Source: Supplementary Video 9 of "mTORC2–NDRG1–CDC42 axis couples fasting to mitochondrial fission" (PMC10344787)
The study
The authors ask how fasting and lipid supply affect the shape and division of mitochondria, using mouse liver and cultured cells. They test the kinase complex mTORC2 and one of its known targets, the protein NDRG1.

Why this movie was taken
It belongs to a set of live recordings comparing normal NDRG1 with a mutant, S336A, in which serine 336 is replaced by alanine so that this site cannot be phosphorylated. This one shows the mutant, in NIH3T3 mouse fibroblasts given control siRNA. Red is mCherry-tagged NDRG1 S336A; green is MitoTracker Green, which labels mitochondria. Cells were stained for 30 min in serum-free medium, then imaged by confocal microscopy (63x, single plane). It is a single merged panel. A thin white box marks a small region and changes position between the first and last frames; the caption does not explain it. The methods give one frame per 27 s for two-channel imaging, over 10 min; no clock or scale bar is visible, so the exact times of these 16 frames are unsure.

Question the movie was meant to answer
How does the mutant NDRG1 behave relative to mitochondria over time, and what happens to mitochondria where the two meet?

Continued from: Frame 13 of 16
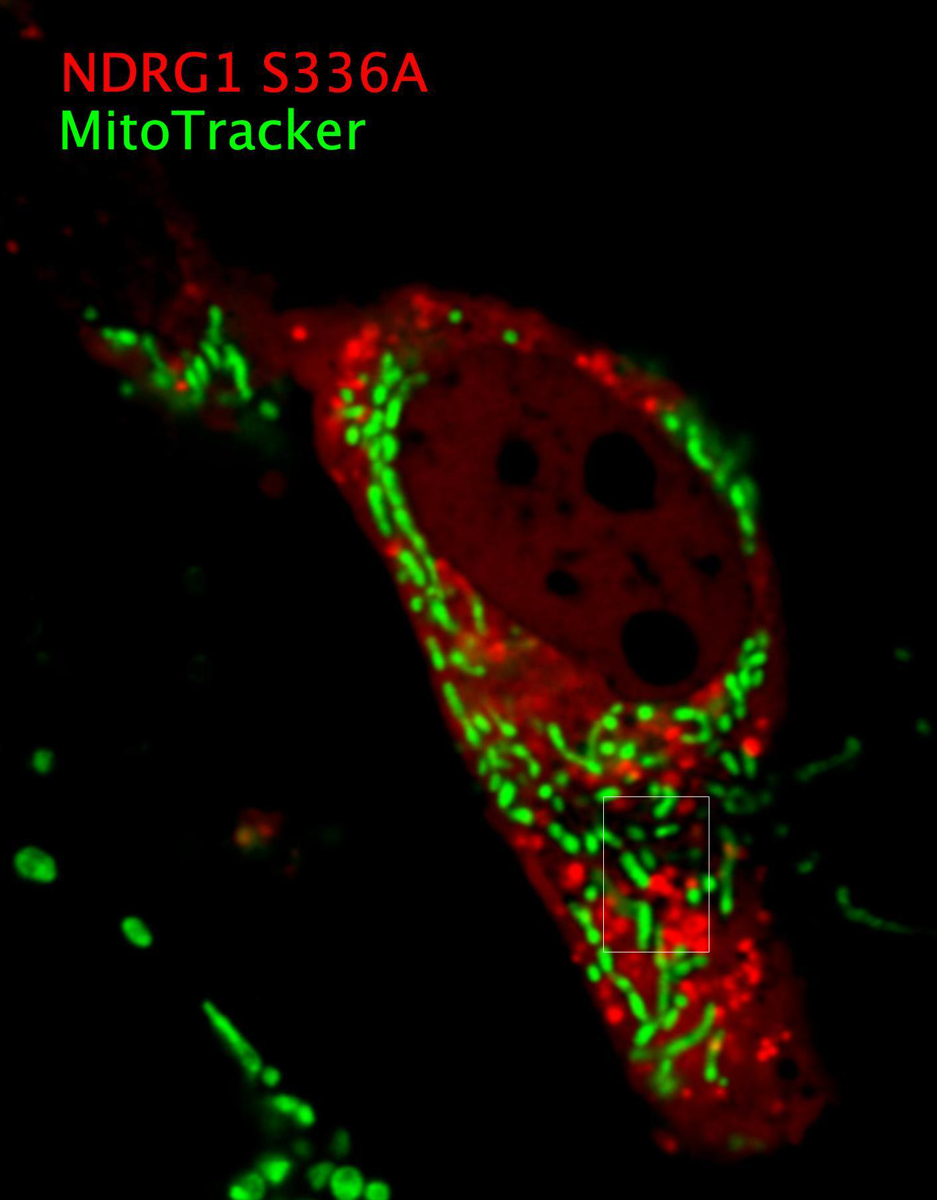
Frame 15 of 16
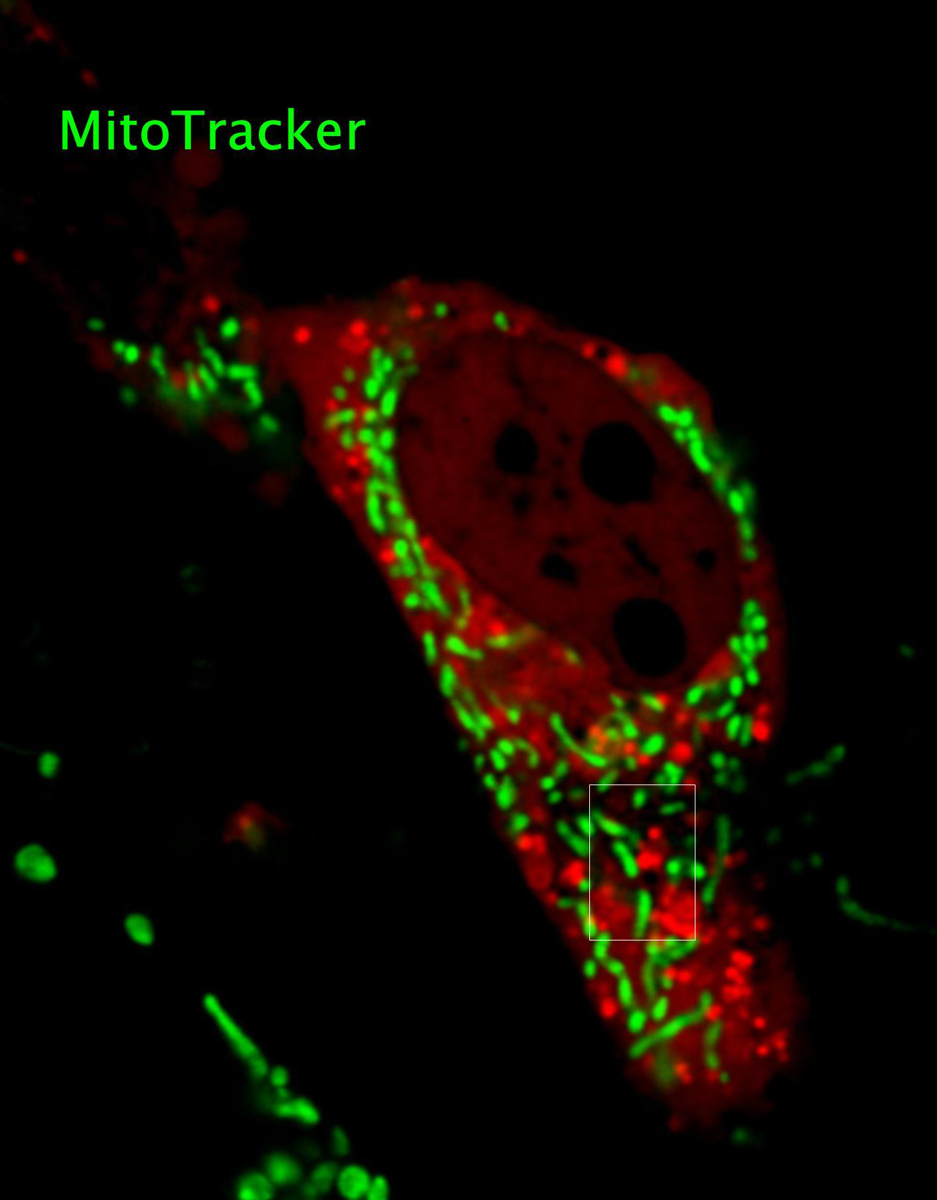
The mutant NDRG1 body keeps its place at the end of the boxed short rod, while the dense cluster beside the lower rod persists, so contact without S336 phosphorylation lasts through most of the recording. The short rod and its neighbour come close again in frames 14 and 15, with a boundary between them, which fits two mobile mitochondria meeting repeatedly. The two round pieces beside the cluster also touch in frame 14, and in frame 15 a dim arch links them. They are therefore more likely parts of one curved mitochondrion crossing the plane than products of lasting fission, although re-contact of separated pieces remains possible. The curved tubule's oblique arm fades to a faint, broad blur, as a tubule sinking out of focus would; division at its junction cannot be excluded. Long tubules persist among NDRG1 puncta below the box, again showing that proximity alone does not force division.

The broad end pulls back and loses its clear spaces, as its puncta shift inward and the nucleus moves slightly toward the tail. Rounded swellings are again visible along the tail process and a bulge re-forms beside the nucleus, probably blebs driven by cortical contraction. NDRG1 flanks a dark centre on that margin, as it would around an endosome-like vesicle.

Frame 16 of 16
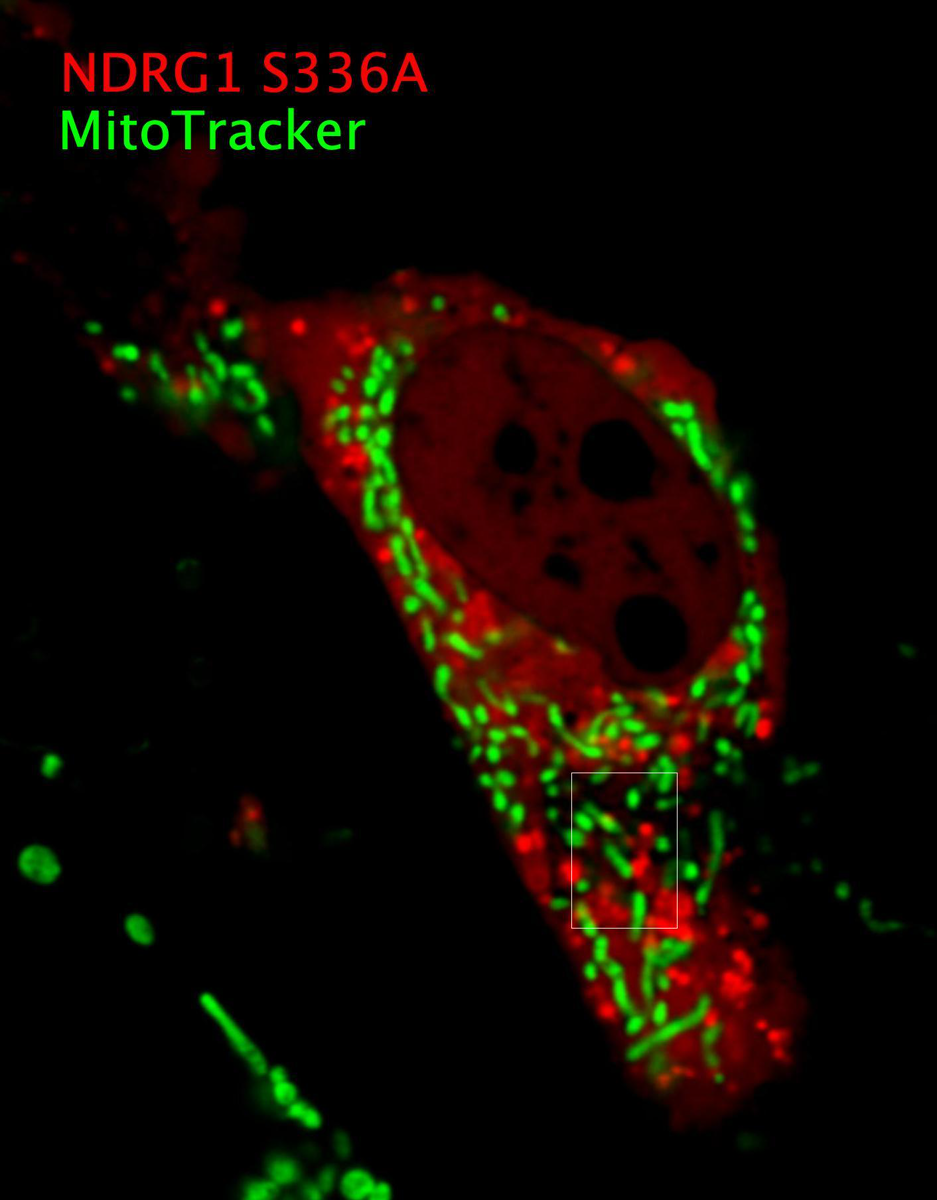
The mutant NDRG1 ends the recording still pressed against the boxed mitochondria: its body remains at the end of the short rod, and the lower rod stays whole next to the dense cluster. The short rod and its neighbour draw apart again, as two independent mitochondria would. A small NDRG1 punctum now overlaps the neighbour near the gap, but those rods were separate from the start, so it did not cut them. One of the two round pieces beside the cluster dims while the other stays bright, so their link can no longer be judged. Long tubules below the box also persist among puncta.

Contact therefore survives loss of S336 phosphorylation, while no cut clearly forms at a contact site. This fits a model in which phosphorylation is needed after docking, probably to engage the fission machinery, but only comparison with normal NDRG1 can test that. One cell and one optical plane cannot show that division is reduced.

The nucleus hardly moves, and the bulge beside it swells slightly, so the cortex remains active.

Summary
This fibroblast keeps remodelling its mitochondria while the S336A mutant of NDRG1 moves among them as puncta, probably endosome-like vesicles. At 27 s per frame, the 16 frames span about 7 min, though the timing is unsure. From the start, the mutant occupies cytosol, nucleus and bright puncta, and one large body lies against boxed mitochondria. Through about 2 min (frame 5) this body deforms but keeps its contact, and the curved tubule beside it fades and later recovers. Around frames 4–5, a rod and beads just outside the box join and then stay as one mitochondrion, a probable fusion. Around 3–4 min (frames 7–9), more puncta cluster in the box, and two rods that were separate from the start meet end to end and part again. Around 5 min (frames 12–13), a two-lobed mitochondrion beside the cluster looks like two round pieces, but these touch or are linked again in frames 14–15. The cell also bulges, spreads, retracts and shifts its nucleus back and forth without sustained migration, so some organelle movement is passive.

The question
Partly. The mutant NDRG1 makes lasting contact with mitochondria: a body stays at the end of the boxed short rod in frames 1–16, and a dense cluster persists beside the lower rod from frame 9. Phosphorylation at S336 is therefore not needed for apposition, although one confocal plane cannot prove membrane tethering. No lasting cut clearly forms at a contact. The curved tubule's arm recovers in frames 7–11 before sinking out of focus, and the lower rod stays whole in frame 16. The apparent break in frames 8–9 is two independent mitochondria parting. The round pieces in frames 12–13, one touching an NDRG1 punctum, remain an ambiguous exception that is more likely a curved mitochondrion crossing the plane. This fits contact without efficient division, but comparison with normal NDRG1 across many cells is needed.

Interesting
First, tagged NDRG1 fills the nucleus faintly but spares nucleoli throughout. In the companion recording of normal NDRG1, the nucleus is much darker relative to the puncta, although this is one cell each and expression may differ. The mutant may enter or be retained in the nucleus, or cleaved mCherry may diffuse in. The distribution is clear; its cause is not. Blots for free mCherry, plus staining of endogenous NDRG1 and matched expression of normal and mutant protein, would separate these.

Second, mitochondria may still fuse: the rod and beads beside the box join by frame 5 and stay joined, and long mitochondria become prominent at the broad end by frames 13–16. The first is probable fusion; the second could equally be transport or refocusing, so my confidence there is low. If fusion continues while division is weak, mitochondria should lengthen over time. Volumetric imaging with photoactivatable matrix GFP would test whether contents mix.

Third, the margin beside the nucleus bulges repeatedly (frames 6–9, 15 and 16), and swellings appear along the tail from about frame 8. These are probably blebs from cortical contraction, perhaps caused by light or serum withdrawal. I am moderately confident that they are blebs, but not of their cause. Myosin II inhibition, lower light and a membrane marker would test this.

